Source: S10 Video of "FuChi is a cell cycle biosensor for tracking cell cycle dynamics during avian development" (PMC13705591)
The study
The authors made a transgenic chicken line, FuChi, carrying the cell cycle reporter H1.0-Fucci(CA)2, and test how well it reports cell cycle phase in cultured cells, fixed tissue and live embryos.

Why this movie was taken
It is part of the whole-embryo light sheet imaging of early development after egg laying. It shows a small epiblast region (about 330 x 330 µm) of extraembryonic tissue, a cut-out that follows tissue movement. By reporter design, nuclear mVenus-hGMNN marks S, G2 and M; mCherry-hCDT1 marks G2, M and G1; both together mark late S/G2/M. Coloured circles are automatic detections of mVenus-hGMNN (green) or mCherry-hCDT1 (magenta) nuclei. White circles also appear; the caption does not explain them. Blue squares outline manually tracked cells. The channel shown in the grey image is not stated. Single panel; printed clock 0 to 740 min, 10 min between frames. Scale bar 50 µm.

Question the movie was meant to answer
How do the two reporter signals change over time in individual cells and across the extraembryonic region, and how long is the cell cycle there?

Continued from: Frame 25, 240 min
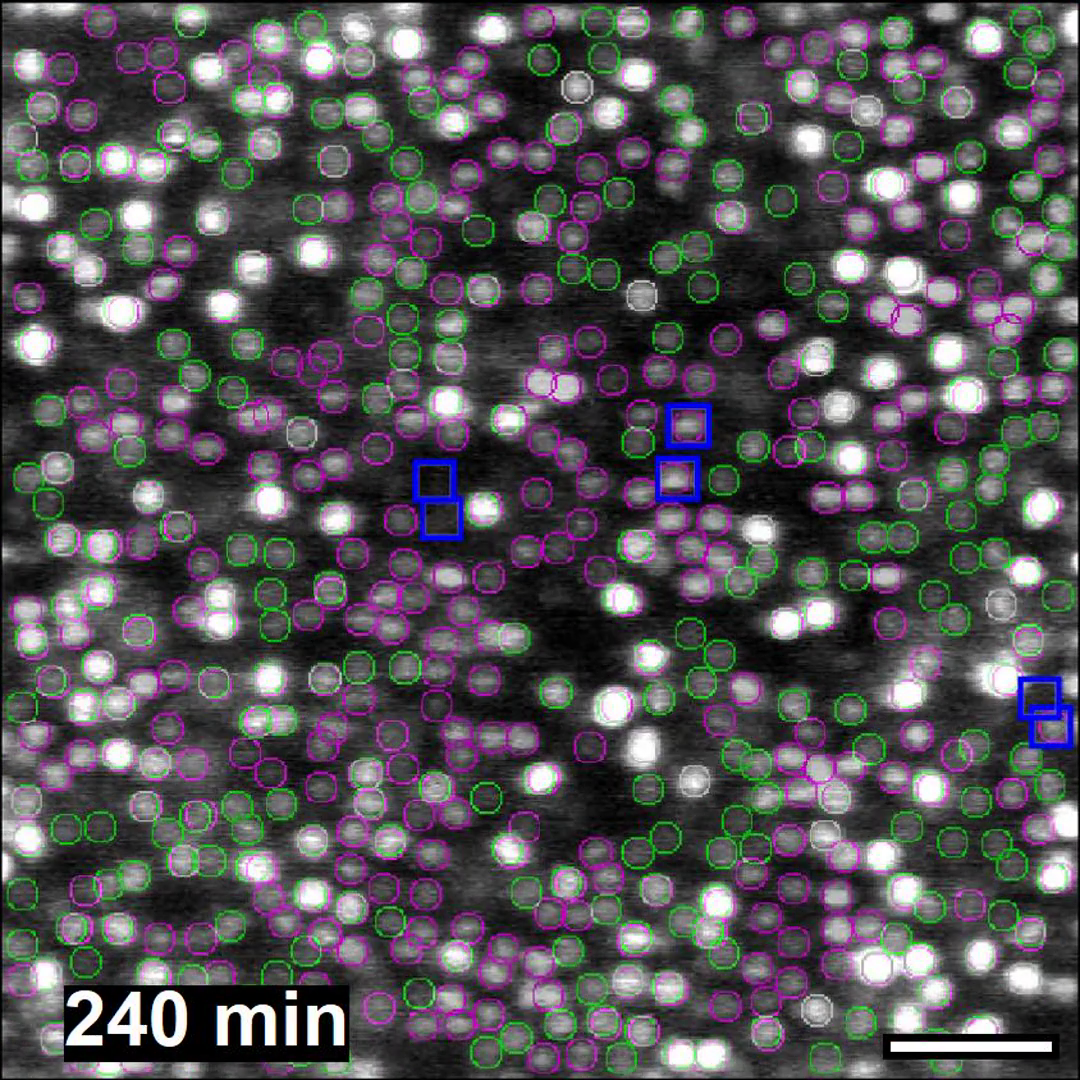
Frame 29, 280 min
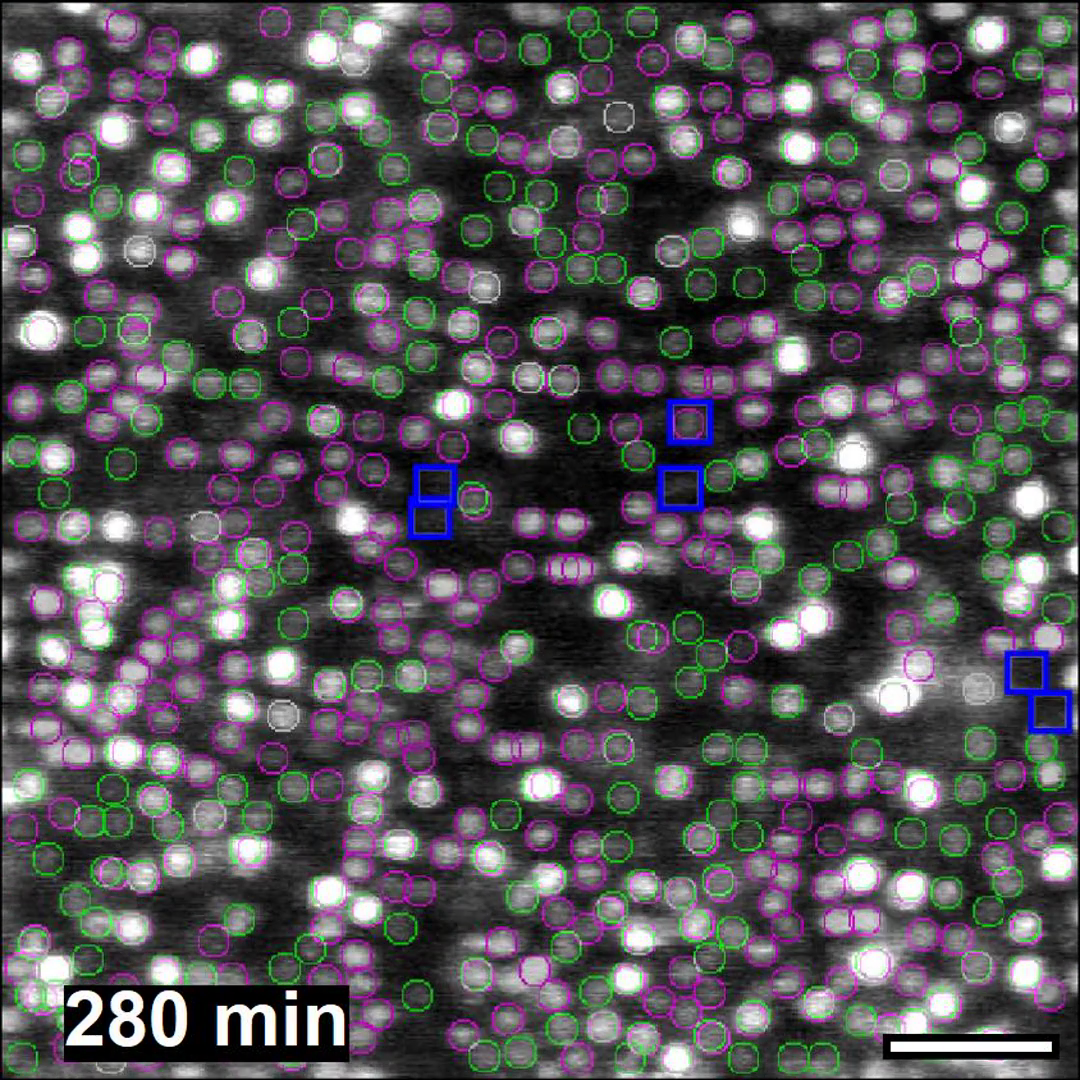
The remaining tracked daughters now follow the first pair out of G1. The second rightmost daughter loses its mCherry-hCDT1 signal between 250 and 270 min. The uppermost sisters hold their plateau until about 260 min; by 280 min one is dark and undetected while the other is fading but still detected. All three families therefore show the same steep fall about 2 to 2.5 h after their daughters were first marked, which favours CUL4-Ddb1 degradation at S-phase entry over chance defocus. Sisters can be offset by ten minutes or more, so each probably sets its own S-phase start.

The centre-left pair has stayed dark since 240 min without an mVenus detection. Early S thus seems to include a reporter-poor gap of at least 40 min, probably because hGMNN must accumulate and mVenus mature, so mVenus-only counts would underestimate S phase.

The wider sheet remains asynchronous: many cells are still mCherry-only, while an untracked bright nucleus fades between 260 and 270 min, probably entering mitosis.

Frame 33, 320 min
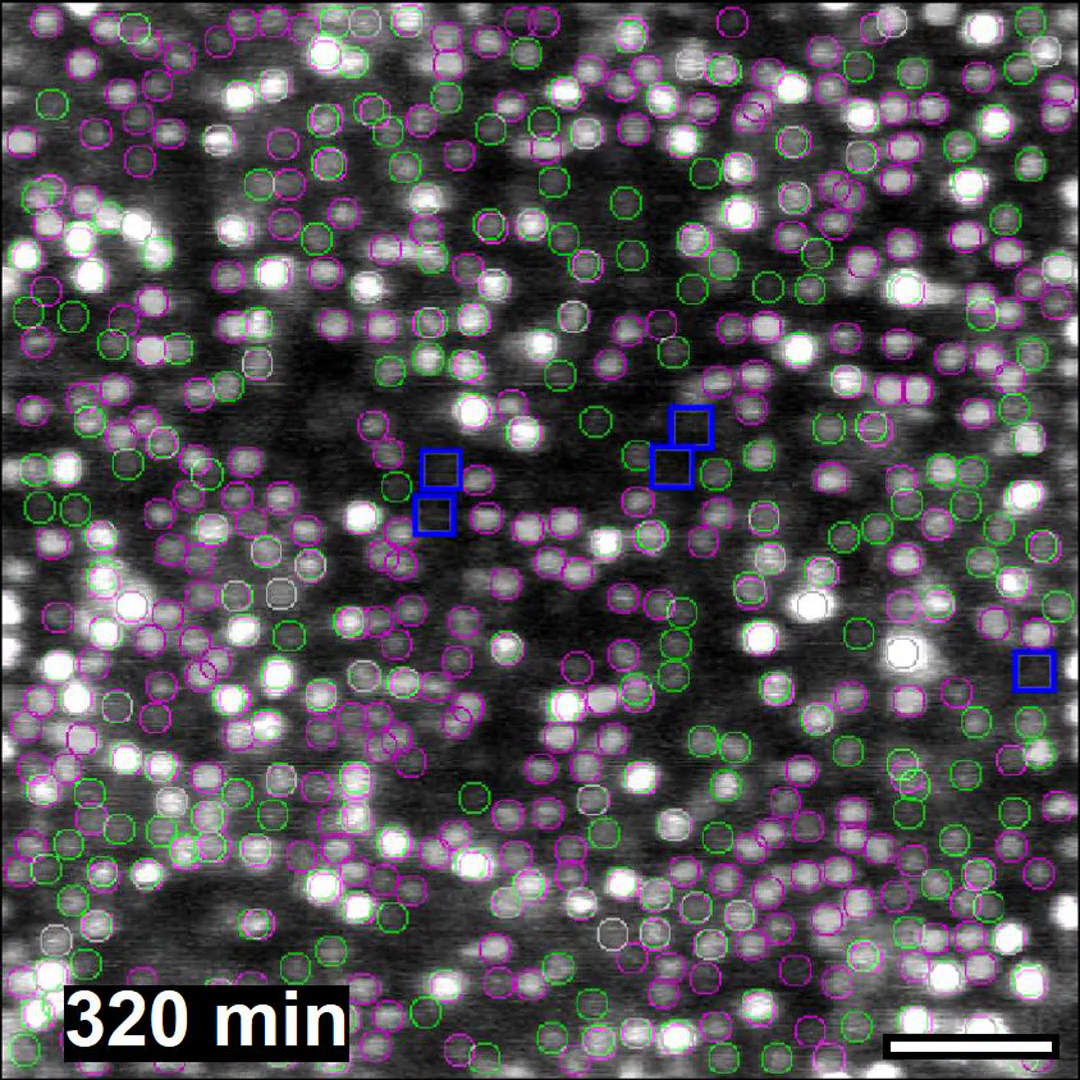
All the daughters still marked are now in the reporter-poor state that follows G1. The last uppermost sister keeps a faint mCherry-hCDT1 detection until 290 min and is dark by 300 min, about 2.5 h after the pair was first marked. Its sister was already dark at 280 min, which supports individually timed S-phase entry. The second rightmost daughter is no longer marked from 290 min and probably left the cut-out, as it lay near the edge.

The centre-left sisters remain undetected, so the gap lasts at least 80 min. mVenus-hGMNN probably accumulates slowly in early S, although a high detection threshold would lengthen the gap, and no visible nucleus independently confirms the marked positions. The marked uppermost sisters draw back together, from about 21 to 13 µm, so sister spacing is not simply growing.

Elsewhere divisions continue. Below and to the left of the rightmost tracked cell, a very bright nucleus fades by 290 min while keeping both detections to 300 min, and two mCherry-only nuclei flank its place by 310 min. A nearby bright nucleus fades at 310 min while keeping both detections, again consistent with dispersal at mitotic entry before mVenus-hGMNN is destroyed.

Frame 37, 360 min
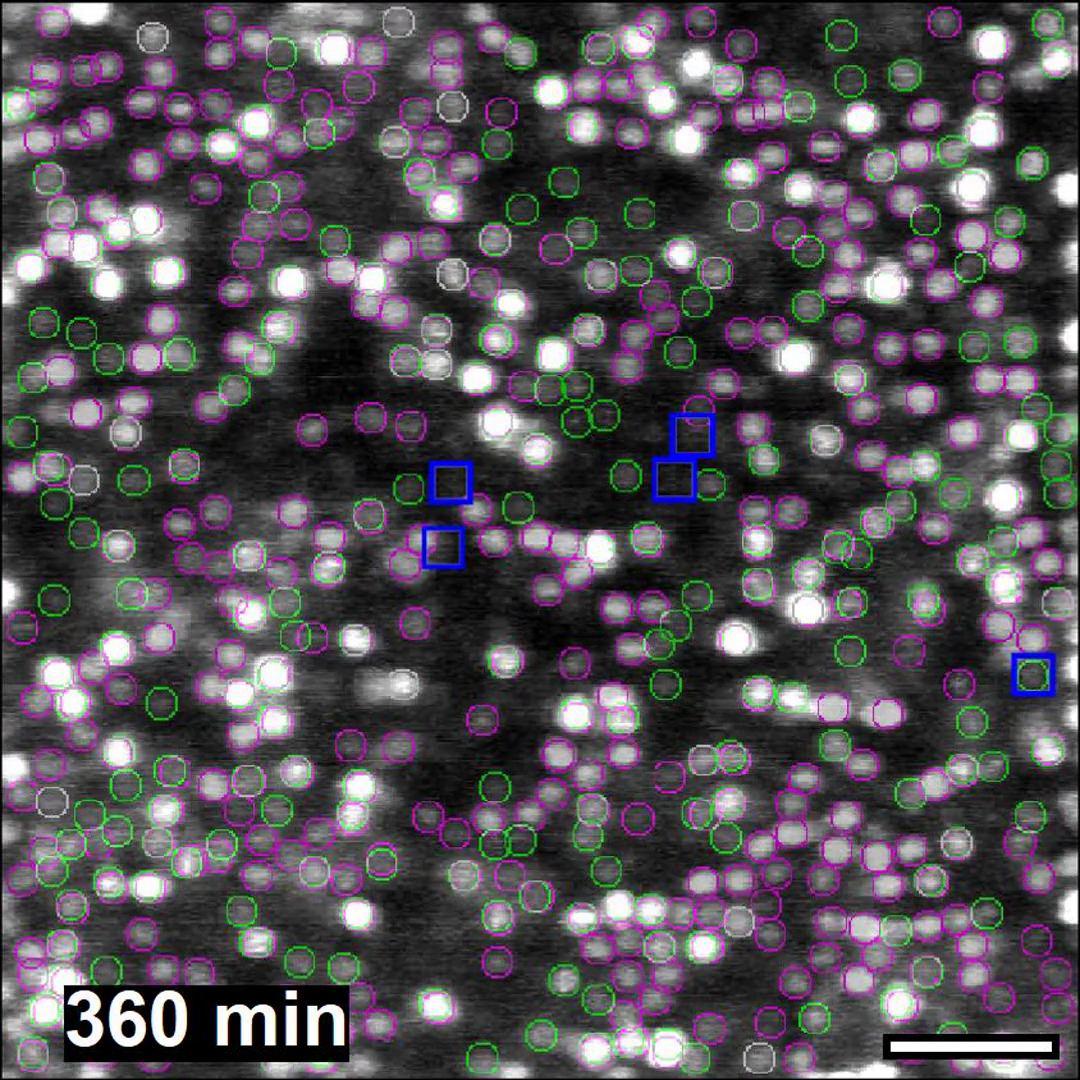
The tracked daughters are beginning to rebuild mVenus-hGMNN, as expected if they are already in S phase. The remaining rightmost daughter, dark since about 240 min, gains an mVenus-only detection at 330 min, loses it at 340 min and holds it through 350 and 360 min. The upper centre-left sister gains one at 350 min only. This flicker suggests reporter just reaching the detection threshold, so the gap after G1 lasts roughly 90 to 120 min. These detections also support the marked positions, previously unconfirmed by visible nuclei. The uppermost sisters, dark later, remain undetected.

Across the sheet, mVenus-only nuclei fall to about 80, a third of their number at the start, while mCherry-only nuclei hold steady at well over 200. The starting S-phase cohort has largely moved on, and the cells now leaving G1 are probably still below mVenus detection.

The centre-left sisters move apart, from about 14 to 20 µm, while the uppermost pair barely changes. Local cell rearrangement is therefore likelier than uniform stretching.

Below and to the left of the rightmost cell, a very bright double-positive nucleus becomes diffuse by 330 min and mCherry-only by 350 min. Mitosis is plausible, but I cannot resolve daughters.

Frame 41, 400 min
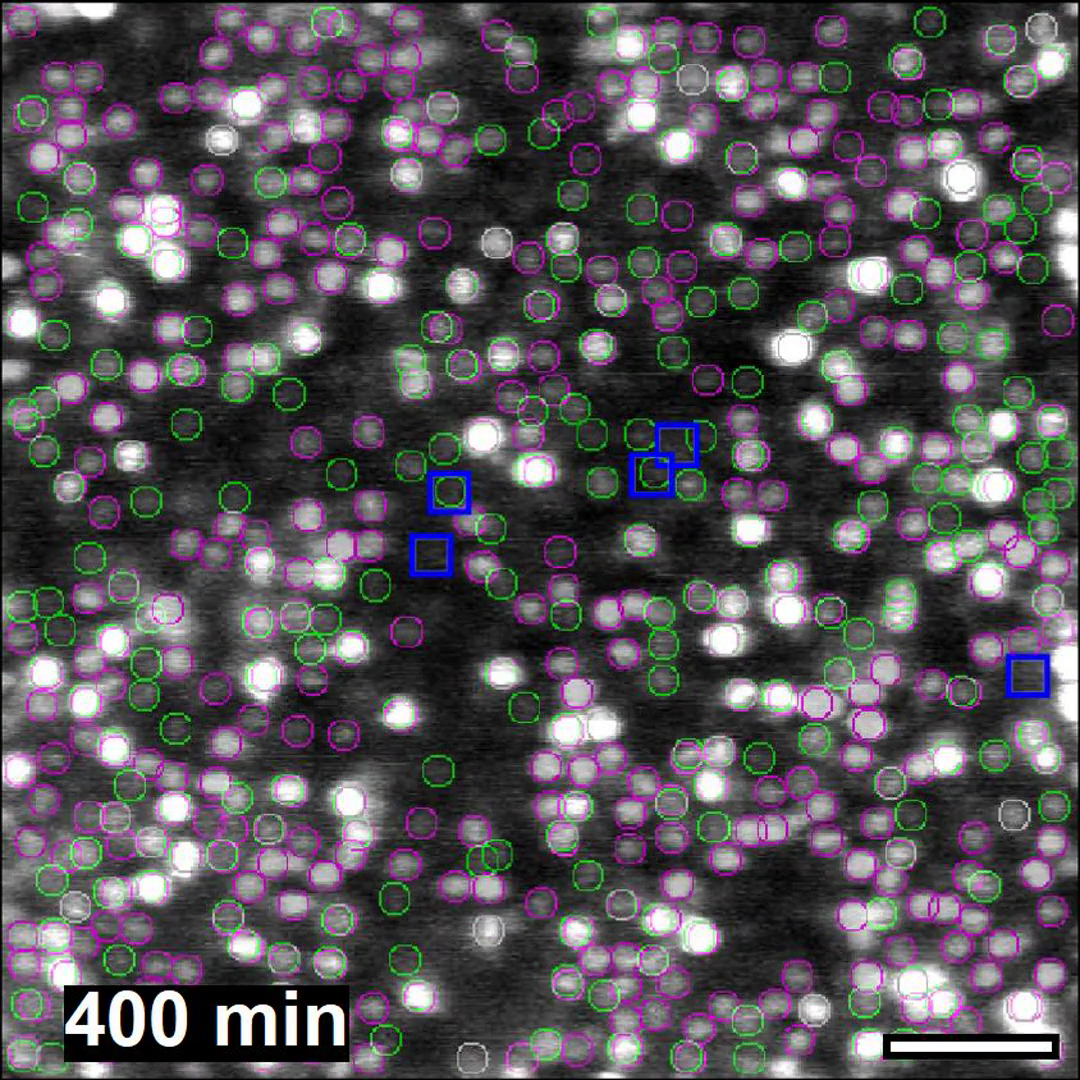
The tracked S-phase cells continue to rebuild mVenus-hGMNN, each at its own pace. The upper centre-left sister, detected only briefly at 350 min, now keeps an mVenus-only detection from 370 to 400 min, and the lower of the uppermost sisters gains one at 390 min and holds it. The lower centre-left sister still has none about 160 min after going dark, so my 90 to 120 min estimate for the reporter-poor gap was too narrow. The rightmost cell's detection has lapsed by 400 min, probably because its reporter is still near threshold.

Elsewhere, several double-positive nuclei between the uppermost sisters and the rightmost cell brighten steadily, consistent with reporter build-up through late S/G2. A very bright nucleus below the uppermost sisters fades by 380 min, keeps both detections at 390 min and appears mCherry-only at 400 min. That order again fits mitosis, though I cannot resolve two daughters.

The centre-left sisters stop separating, holding at about 20 µm.

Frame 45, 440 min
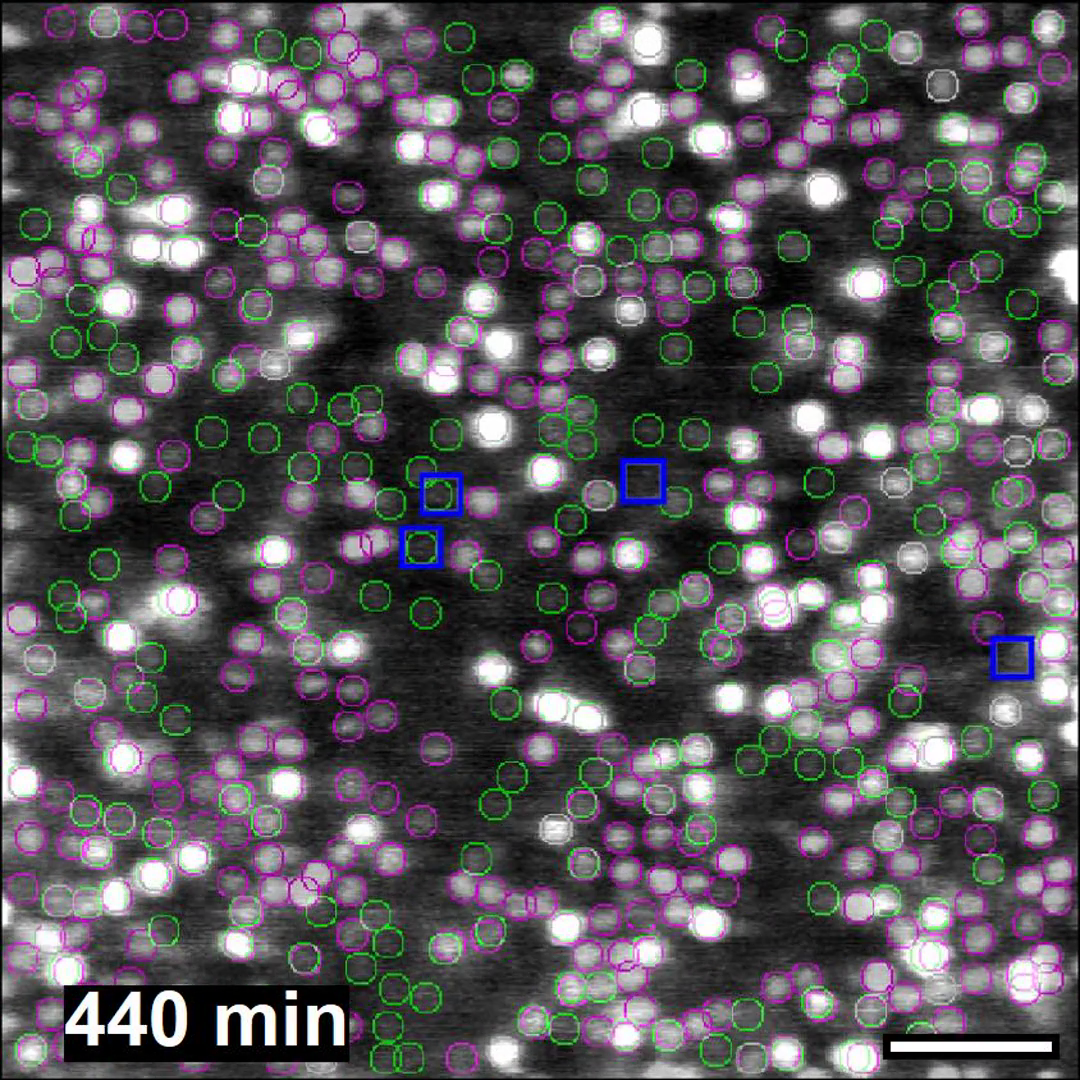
The tracked cells continue through S phase without regaining mCherry-hCDT1. The lower centre-left sister shows its first mVenus-hGMNN detection at 440 min, about 200 min after going dark and well after its sister, although one frame could be threshold flicker. The rightmost cell is detected at 410 and 420 min, then lapses again. The centre-left pair was marked as daughters at 100 min and has not divided again, so their cycle exceeds about 340 min. Only one box remains visible for the uppermost sisters from 420 min, so I can no longer follow both separately.

Further along the cycle, reporter builds up faster. Between the centre and the rightmost cell, two adjacent nuclei, mVenus-only at 400 min, brighten strongly by 420 to 430 min and appear double-positive, as expected if CUL4-Ddb1 activity falls in late S and mCherry-hCDT1 returns. Nearby, a very bright nucleus fades between 420 and 430 min yet keeps both detections, probably entering mitosis; no daughters are resolved yet.

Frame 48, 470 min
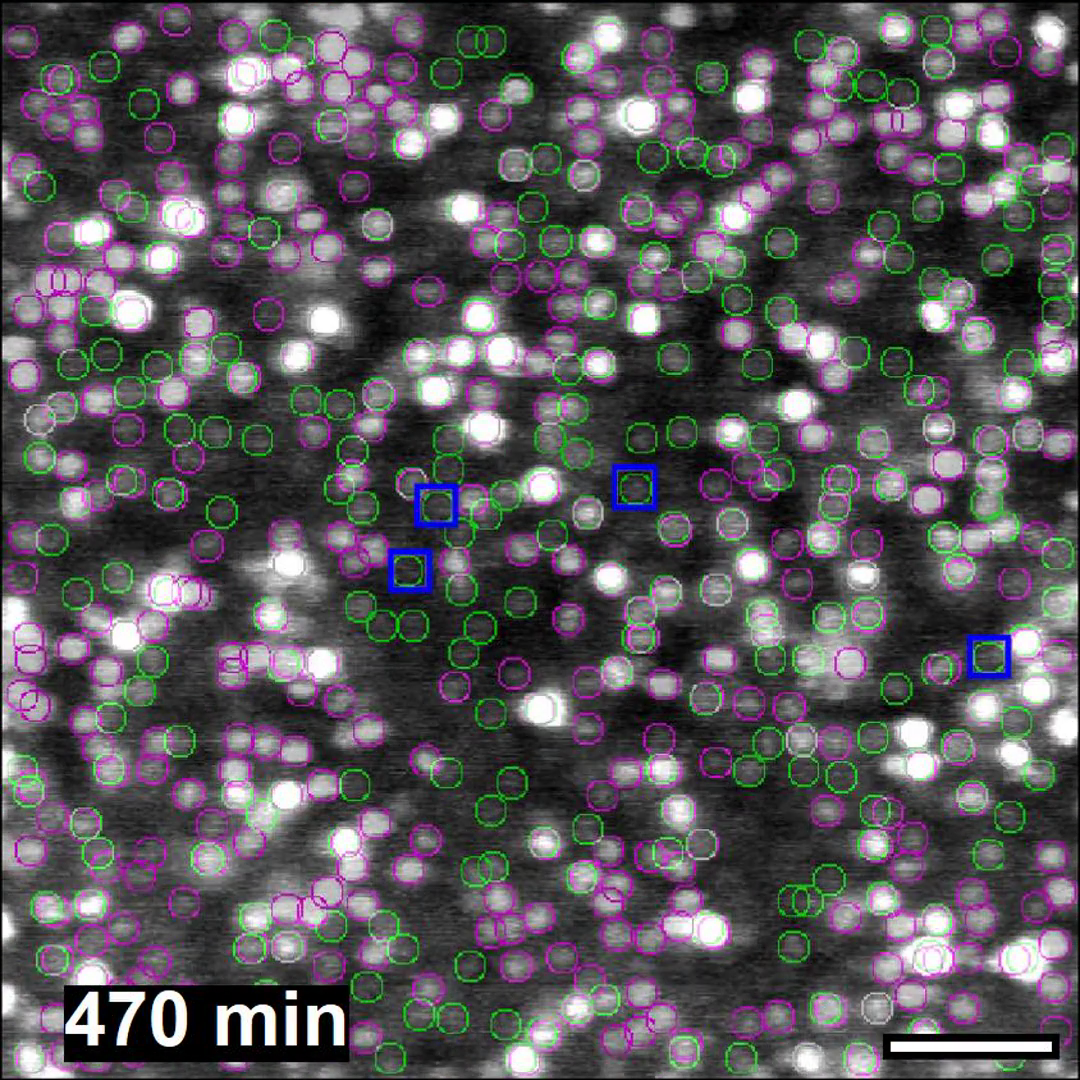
A local cluster of cells between the uppermost and rightmost tracked cells is probably entering mitosis, while the tracked daughters remain in S phase. Two adjacent bright nuclei fade together between 450 and 460 min and still carry both detections at 470 min. At least two more nearby fade between 460 and 470 min and also keep both. This fits reporter dispersing at nuclear envelope breakdown before APC/C clears mVenus-hGMNN. A neighbour stays bright and sharp, so defocus is less likely, and daughters are not yet resolved. Just below, another bright nucleus dims by 450 min, and mCherry-only nuclei lie in its place by 470 min, probably new G1 daughters.

The remaining uppermost daughter holds an mVenus-only detection from 450 to 470 min. The lower centre-left sister loses its detection at 450 min but holds one from 460 min, and the rightmost cell regains detection at 470 min. None shows returning mCherry-hCDT1 or divides, so the centre-left cycle now exceeds about 370 min.

